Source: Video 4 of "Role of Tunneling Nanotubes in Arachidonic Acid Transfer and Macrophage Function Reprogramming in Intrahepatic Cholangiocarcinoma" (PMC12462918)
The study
The authors co-culture human cholangiocarcinoma cells with macrophages derived from the human monocytic line THP-1 (differentiated with PMA). They ask by which routes material, especially fatty acids, could pass from tumour cells to macrophages, and how macrophages are affected. Candidate routes are thin cell-to-cell tubes (tunneling nanotubes), engulfment of tumour cells, and uptake of secreted material.

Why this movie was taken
To examine one candidate route, engulfment of whole tumour cells. Live confocal imaging of one co-culture field; no drug treatment is stated. Red: mCherry macrophages. Green: GFP HuCC-T1 tumour cells. Blue: Hoechst 33342, nuclei. The colours are overlaid on a grey image that looks like transmitted light; many cells show little red or green, and the paper does not say what these are. Single panel, 80 frames, 10 min apart; printed clock from 0 to 13 h 10 min. Scale bar 50 µm. The methods give 37 °C and 5% CO2 for live imaging.

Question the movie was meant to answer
Do macrophages engulf whole tumour cells during the recording, and if so, when and how often?

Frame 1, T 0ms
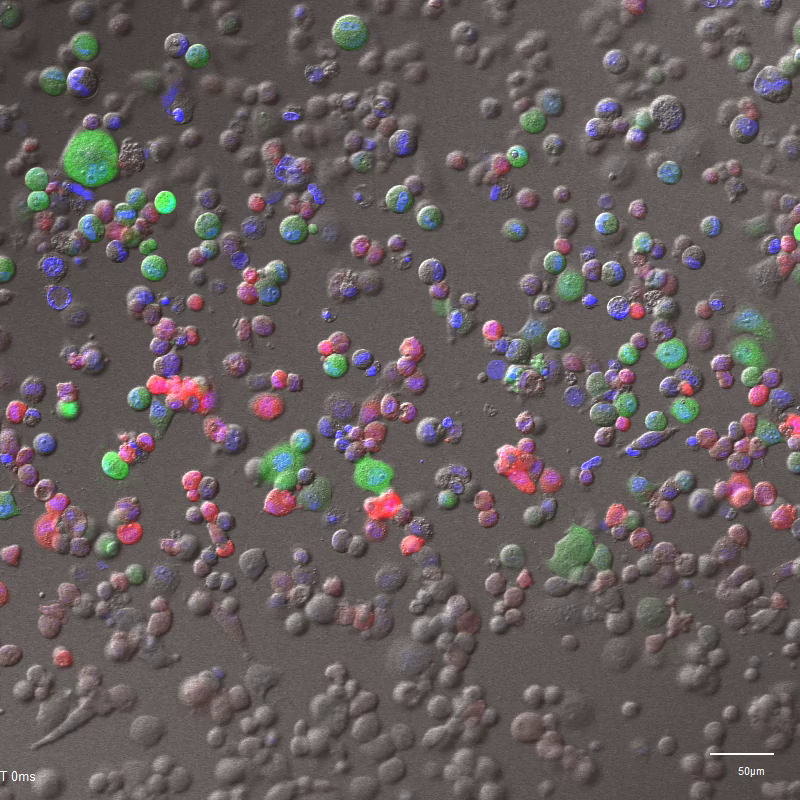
This co-culture pairs GFP HuCC-T1 cholangiocarcinoma cells with mCherry THP-1-derived macrophages, to test whether macrophages take up whole tumour cells. In other systems, a macrophage recognises "eat-me" signals such as phosphatidylserine on a dying target, pushes an actin-driven cup around it, seals it into a phagosome and digests it. Live tumour cells often resist through CD47, which signals to macrophage SIRPα. Convincing engulfment here would be a GFP cell becoming enclosed by an mCherry cell and staying inside as it moves; because acid dims GFP, a swallowed cell might then fade.

At the start, most cells of both types are round, with few flattened or elongated, so adhesion and spreading look limited, probably because they were recently plated. Many macrophages sit in small clusters, and several touch GFP cells, including a bright pair in the close-up, but I see no clearly enclosed tumour cell. Many GFP cells match or exceed the macrophages in size, making them demanding targets. Granular cells and compact or irregular Hoechst-stained bodies suggest some cells are already dying, so potential prey exists. Cells with little label cannot be assigned to either type, especially where all fluorescence fades across the field, probably from uneven focus or illumination.

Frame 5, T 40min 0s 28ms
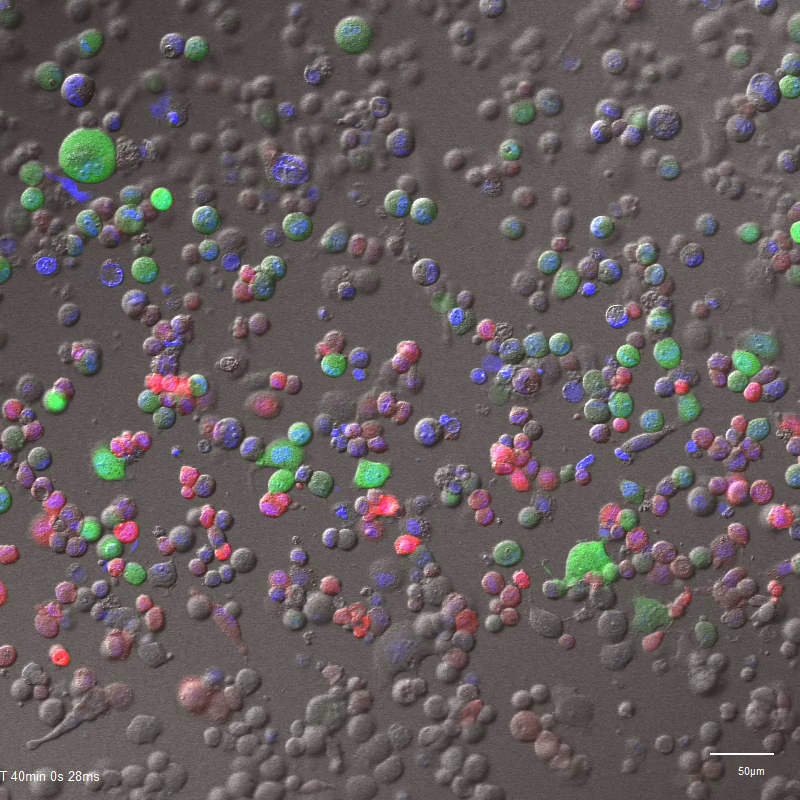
Several GFP tumour cells are attaching and spreading, while the macrophages stay mostly round and clustered. Two tumour cells beside macrophages, including the one in the bright pair, go from rounded to flatter, angular outlines over 40 min, probably as integrin adhesions anchor actin-driven protrusions. That suggests living cells rather than passive prey. Spreading is not uniform: a weakly GFP-positive, tapered cell under a macrophage cluster retracts its tail and rounds up within about 20 min.

Tumour–macrophage contacts persist at several sites, but I see no mCherry cell closing around a GFP cell. Adhesion or an early attempt at uptake could both look like this. One GFP cell touching a macrophage dims and recovers twice, so this is not digestion; it probably moves in and out of focus. Labels also weaken near the top of the field and strengthen lower down, so GFP loss alone cannot count as phagosomal degradation here.

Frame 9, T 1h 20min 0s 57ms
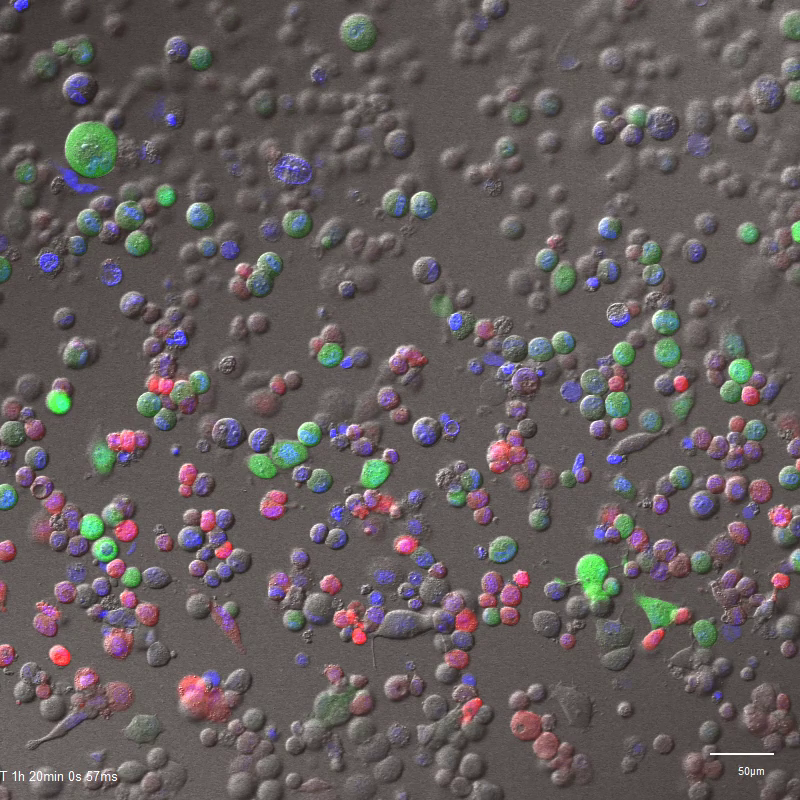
Tumour cells are now both spreading and pulling back, so adhesion is dynamic rather than a steady flattening. A large, broadly spread GFP cell draws in mostly after 1 h, ending as a rounded body with a tapered base. Two angular GFP cells also become rounder. Actomyosin contraction after adhesions release probably drives this; stress is possible, but I see no fragmentation. Meanwhile, another GFP cell beside macrophages sharpens into a triangular shape, and an unassigned cell elongates with a thin trailing tail.

One round GFP cell between macrophages is probably entering mitosis: from about 1 h a compact, Hoechst-positive mass some 8–9 µm across sits at its centre and excludes GFP. The adjacent mCherry cells do not close around it.

Tumour–macrophage contact can also be broken. One GFP cell touching an mCherry macrophage moves away alongside a GFP neighbour, leaving a clear gap, so that contact was not engulfment in progress. A GFP cell beside a macrophage cluster dims and blurs but stays outside it, which fits leaving the focal plane better than digestion. I still see no whole tumour cell enclosed.

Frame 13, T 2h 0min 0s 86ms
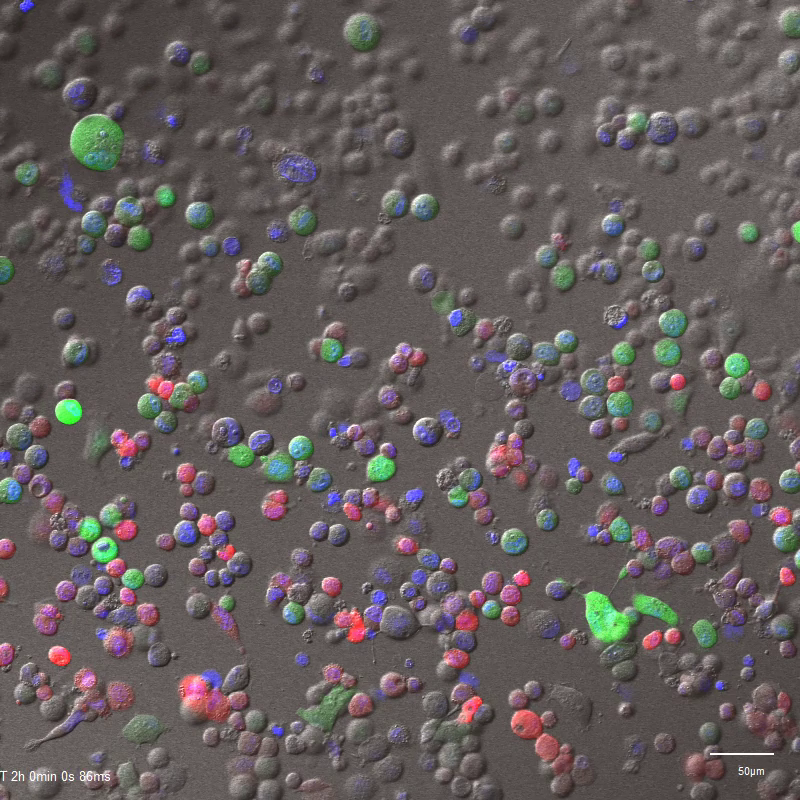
The large GFP tumour cell that had drawn in has re-spread and begun to move, so its rounding was reversible. Over 40 min its body travels about 30 µm and flattens into a broad, angular cell without dividing or fragmenting, which weakens mitosis or death as explanations and fits renewed adhesion and actin-driven protrusion. A thin process runs from it toward a small GFP-positive swelling near a macrophage cluster, clearest by 2 h. It could be a nanotube, a retraction fibre or a fine protrusion; these frames show neither a continuous connection between cells nor cargo moving along it.

The neighbouring triangular GFP cell stretches into a narrow, polarised shape. Its two mCherry macrophages remain outside, and by 2 h their contact with it looks reduced, so they are not enclosing it.

The round GFP cell between macrophages now looks mitotic: by 1 h 50 min its central Hoechst mass has become a bar, about 10 by 6 µm, consistent with chromosomes aligned on a metaphase plate. Elsewhere, two GFP neighbours round up and move apart, and the long unassigned cell shortens. I still see no whole-cell engulfment; the most active tumour cells behave like living, motile cells.

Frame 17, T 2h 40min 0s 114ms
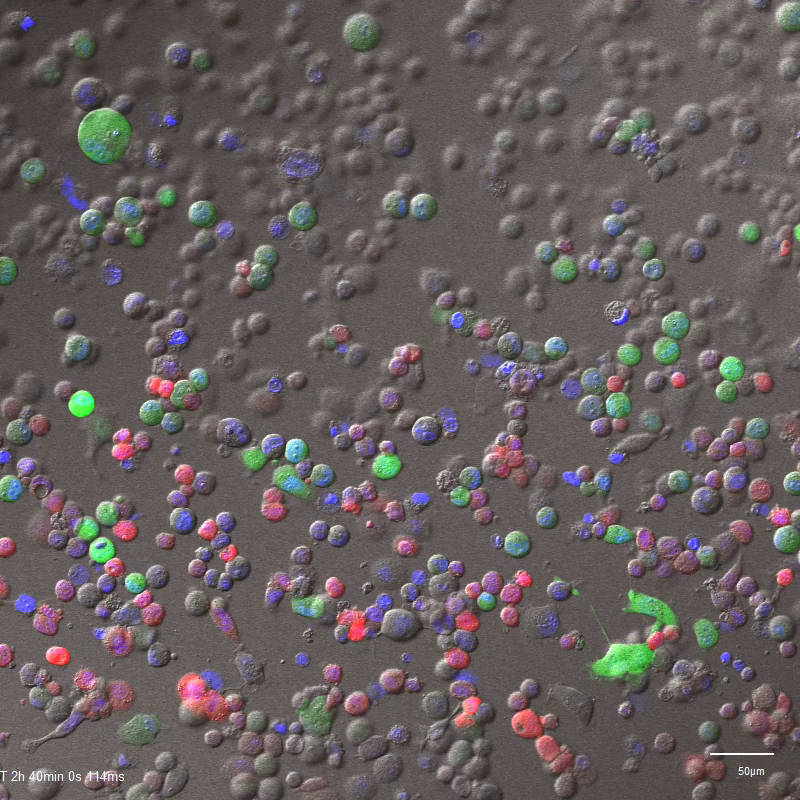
The large GFP tumour cell continues to migrate. As its body moves about another 40 µm, its rear trails a thin process that lengthens toward a small GFP-positive remnant left beside an unassigned cell. This looks more like a retraction fibre, pulled from adhesions that have not released, than a nanotube built to deliver cargo, though transfer cannot be excluded. The move brings the cell against two mCherry macrophages, now held between it and its elongated GFP neighbour. The tumour cell made this contact, and the macrophages do not enclose it.

Cell death is now visible too: at about 2 h 20 min a round unassigned cell breaks into a granular, blebbed cluster with irregular Hoechst signal, consistent with apoptosis, without an evident macrophage around it.

The GFP cell that had dimmed beside a macrophage cluster is now faint, but it is not being swallowed. Transmitted light still shows a flat body with long processes beside the macrophages, so it has probably spread below the sharp plane. The round GFP cell between macrophages keeps its chromosome bar, with no separation of the two halves.

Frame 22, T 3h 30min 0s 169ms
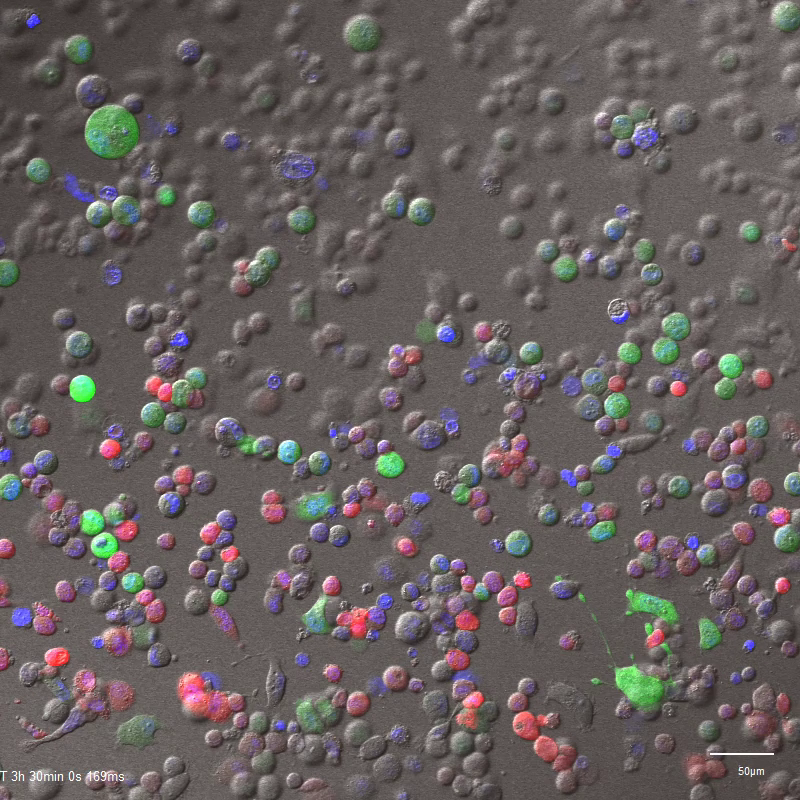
The large GFP tumour cell keeps migrating and leaves its macrophage contact: after about 40 min close to the two mCherry cells, its body moves away and contracts to a more compact shape, with unassigned cells now between them. The macrophages remain outside and do not visibly pursue it. Its trailing process stretches to roughly 60 µm, still ending at the remnant beside the unassigned cell, and develops GFP swellings; a short second process ends in a bulb. Membrane tension could cause this beading. In other systems, retraction fibres also form migrasomes, vesicles that neighbours can take up (PMC9023195), but I see no such uptake here.

A macrophage dies. Between 2 h 50 min and about 3 h 10 min an mCherry cell in a cluster loses its label and becomes a granular ghost with a ring of Hoechst signal, which fits membrane rupture leaking cytosolic protein. The faint GFP cell beside that cluster remains outside it.

Near a macrophage pair, an angular GFP cell becomes a blurred round patch by about 3 h 10 min, then regains an irregular spread outline, so its apparent loss of definition was not digestion. An unassigned cell beside macrophages spreads as it moves toward them. I still see no whole tumour cell enclosed.

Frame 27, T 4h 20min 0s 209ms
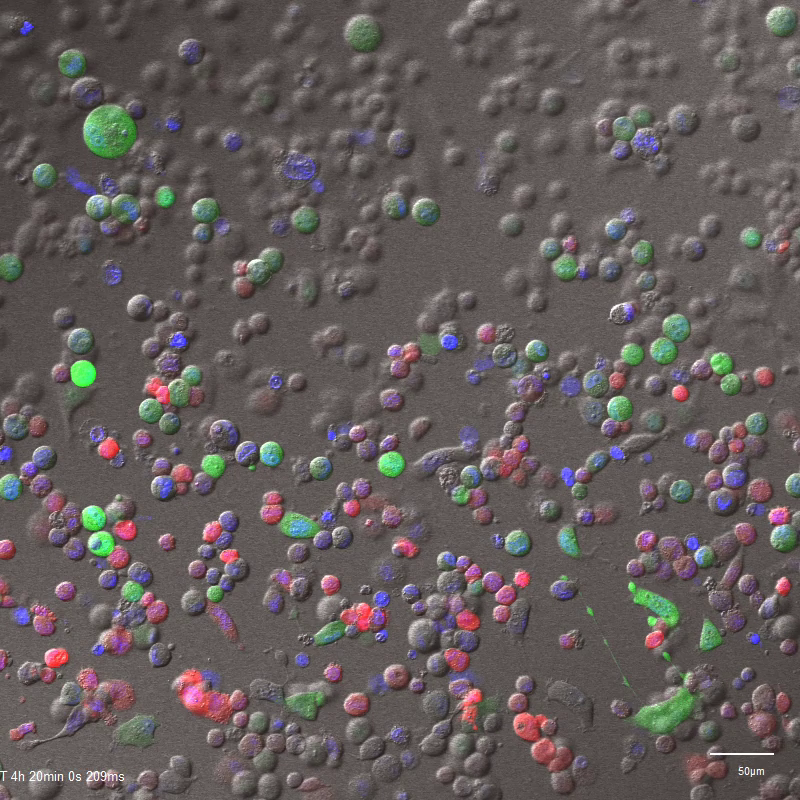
More tumour cells are now polarising and moving, and their contacts with macrophages still form and break without whole-cell engulfment. The large GFP cell migrates further and flattens into a broad crescent. Its trailing process thins into a beaded strand that still reaches the cell's edge at 4 h 20 min, as a retraction fibre under tension would. GFP swellings also remain between it and the two mCherry macrophages beside its elongated neighbour. Macrophages could take up such fragments, but I cannot see any inside them.

That neighbour narrows and bows while the macrophages stay at one end, outside it. Another GFP cell pulls away from a macrophage and becomes wedge-shaped. The faint, flattened GFP cell has moved about 20 µm farther from its macrophage cluster, which argues against uptake there.

Conversely, a GFP cell crawls about 30 µm to a macrophage-containing cluster, leaves a small GFP fragment behind and rounds up there. That makes it worth following, though rounding alone is not uptake. Near another macrophage cluster, an unassigned cell elongates, probably by actin-driven spreading.

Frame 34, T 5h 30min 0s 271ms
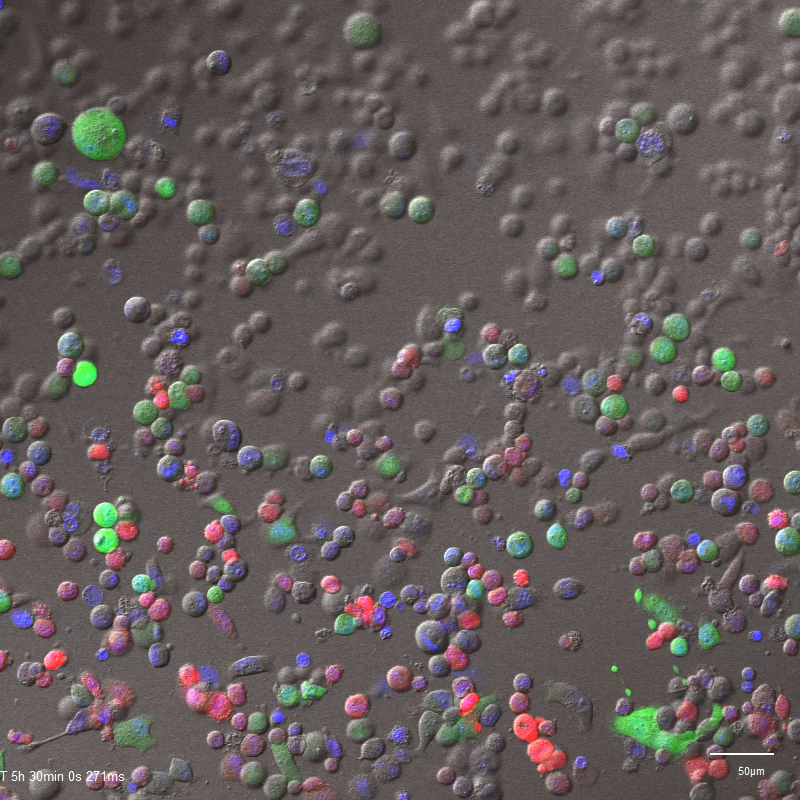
Tumour cells keep crawling through macrophage clusters and leaving them. The GFP cell that had rounded up in a macrophage-containing cluster escapes: around 5 h it pulls out, stretches into a spindle and moves to the next cluster, so its rounding was not uptake. At about 5 h 10 min an mCherry macrophage in the first cluster breaks into a knot of beads, consistent with apoptotic blebbing, so predators are dying as well as potential prey.

The faint GFP cell that had flattened beside a macrophage cluster gathers itself by 5 h and becomes clearly GFP-positive again, well away from those macrophages and next to another GFP cell. Its fading was therefore neither digestion nor rupture.

The large GFP cell reels in its trailing strand. The distal bead moves progressively toward the body, ending nearby by 5 h 30 min, so the far end released while the near end stayed attached. The body spreads broadly beneath or around several cells, including an mCherry one.

A spread GFP cell beside unassigned cells draws in and becomes irregular, bright GFP pieces, probably dying; a nearby macrophage does not enclose them. A focus shift makes dimming elsewhere at 5 h 30 min unreliable. No whole-cell engulfment is visible.

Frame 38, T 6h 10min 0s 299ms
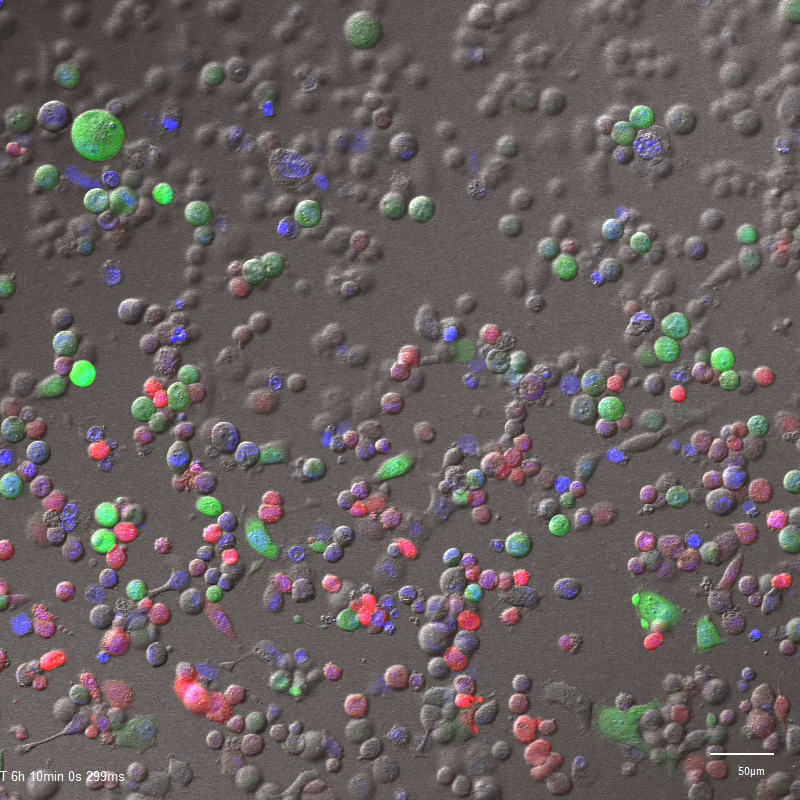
A GFP tumour cell beside the two-macrophage contact loses its signal between 5 h 30 min and 5 h 40 min, but this is not good evidence of uptake. The same round cell had already brightened, dimmed and brightened again between 4 h 40 min and 5 h 20 min, and its brightest frame coincides with the focus shift at 5 h 30 min. It probably sits at a different height from its neighbours and goes out of focus; by 5 h 50 min its body is gone from the plane, so it may also have detached. The paler of the two macrophages is sharp only in that same shifted frame, so its change is focus too. I see no cup and no GFP body retained in either macrophage.

The elongated GFP neighbour widens into a broad, angular cell, its margin now against the GFP swellings, and partly overlaps the paler macrophage. This looks like spreading by a living cell. Two mid-field GFP cells also sharpen into elongated shapes, confirming that some dimming at 5 h 30 min was focus. The large GFP cell's dimming and vanished beads after 5 h 40 min probably include defocus as well.

The mitotic-looking GFP cell still holds its chromosome bar, with no separation and no macrophage closing around it.

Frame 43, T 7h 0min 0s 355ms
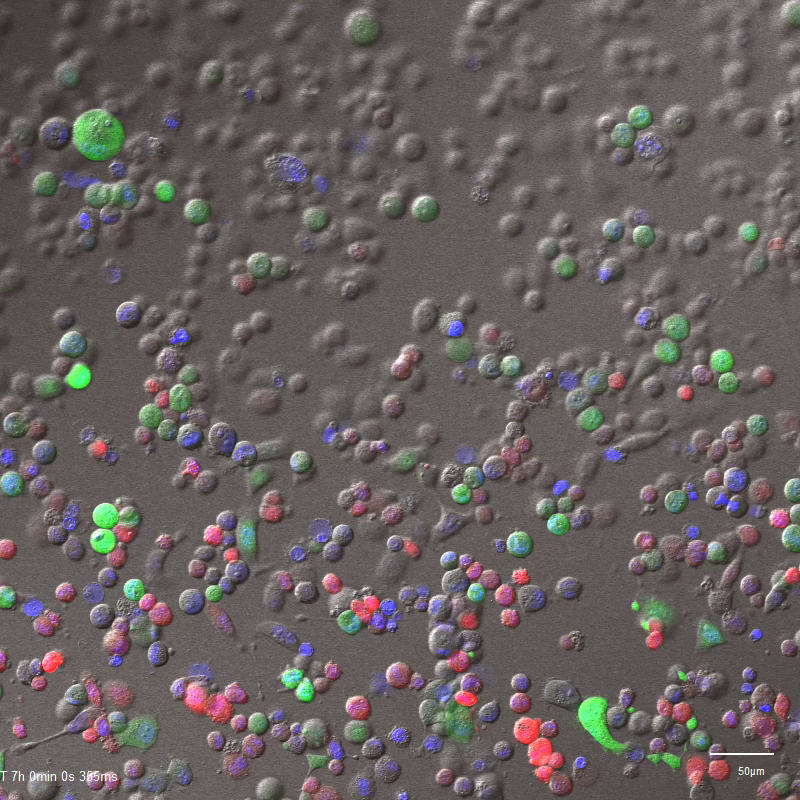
The large GFP tumour cell is alive and moving again: its broad body gathers into a compact leading mass while the rear narrows into a tail trailing GFP-positive pieces. Its brightness and these remnants return as focus changes at 7 h, supporting defocus as the cause of its earlier dimming. It nears a chain of mCherry macrophages without being enclosed. Elsewhere, an oval GFP cell crawls roughly 40 µm past a macrophage pair, then blurs at the focus change.

A branched mCherry macrophage lies over a dim GFP cell. It appears compact at 7 h, but only as focus shifts and with part of its process still faintly visible, so I do not read this as withdrawal. The GFP cell remains visible beside and beneath it, so overlap here was not completed engulfment.

The mitotic-looking GFP cell still shows its chromosome bar at 7 h, more than 5 h after it formed, without visible separation. That suggests a stalled mitosis; imaging light can prolong mitosis in other human cells (PMC10620154), but the cause here is unknown.

Among unassigned cells, irregular GFP pieces become two bright, lumpy bodies. Dying fragments or daughter cells could look like this, and no macrophage encloses them. I still see no whole-cell uptake.

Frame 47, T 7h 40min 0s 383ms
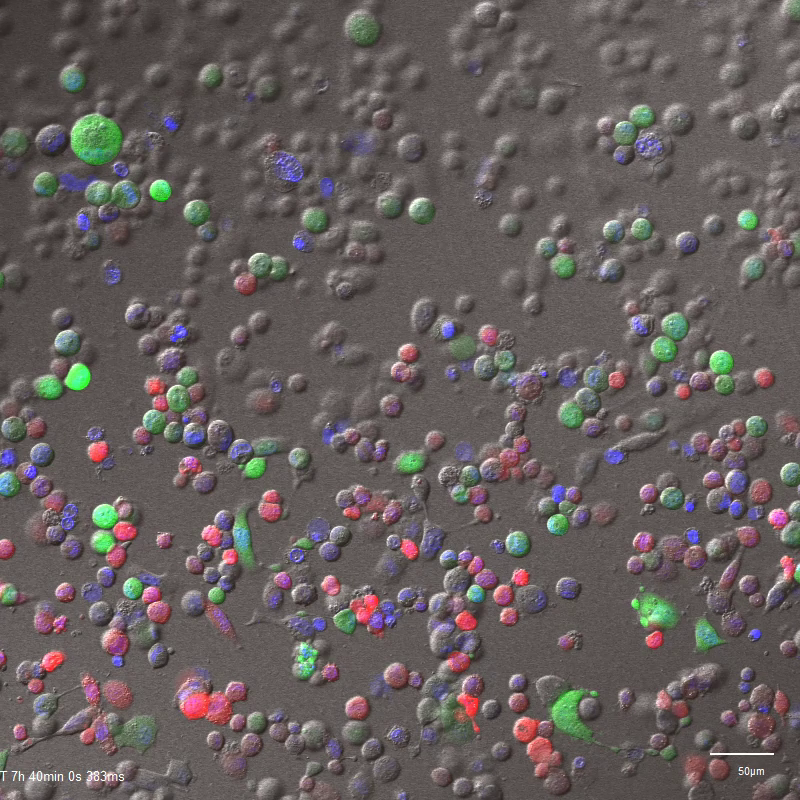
The large GFP tumour cell stops retracting and spreads again, and now it is the tumour cell that curves around a neighbour. Within 10 min its margin forms a crescent against a round unassigned cell, and by 7 h 40 min it partly cups that cell while its tail thins to a thread. Crawling around an obstacle is likeliest; tumour-cell engulfment would require closure, which I do not see.

The mCherry macrophage over the dim GFP cell again shows its long process once focus recovers by 7 h 20 min, so the process was probably there throughout. Part of the macrophage overlies the GFP cell but does not enclose it. The mitotic-looking GFP cell keeps its chromosome bar to about 7 h 10 min and then blurs, so I cannot tell how that mitosis ends.

The two lumpy GFP bodies break into a beaded cluster, favouring apoptosis over the daughter-cell reading. A small mCherry macrophage stays beside this plausible prey without swallowing it.

Thin processes link a Hoechst-positive unassigned cell to a tapered cell and, less clearly, to a weakly mCherry-positive round cell. They could be nanotubes or retraction fibres. A small mCherry-positive speck sits at the tapered cell's far end, but I see nothing moving along the link. I still see no whole-cell uptake.

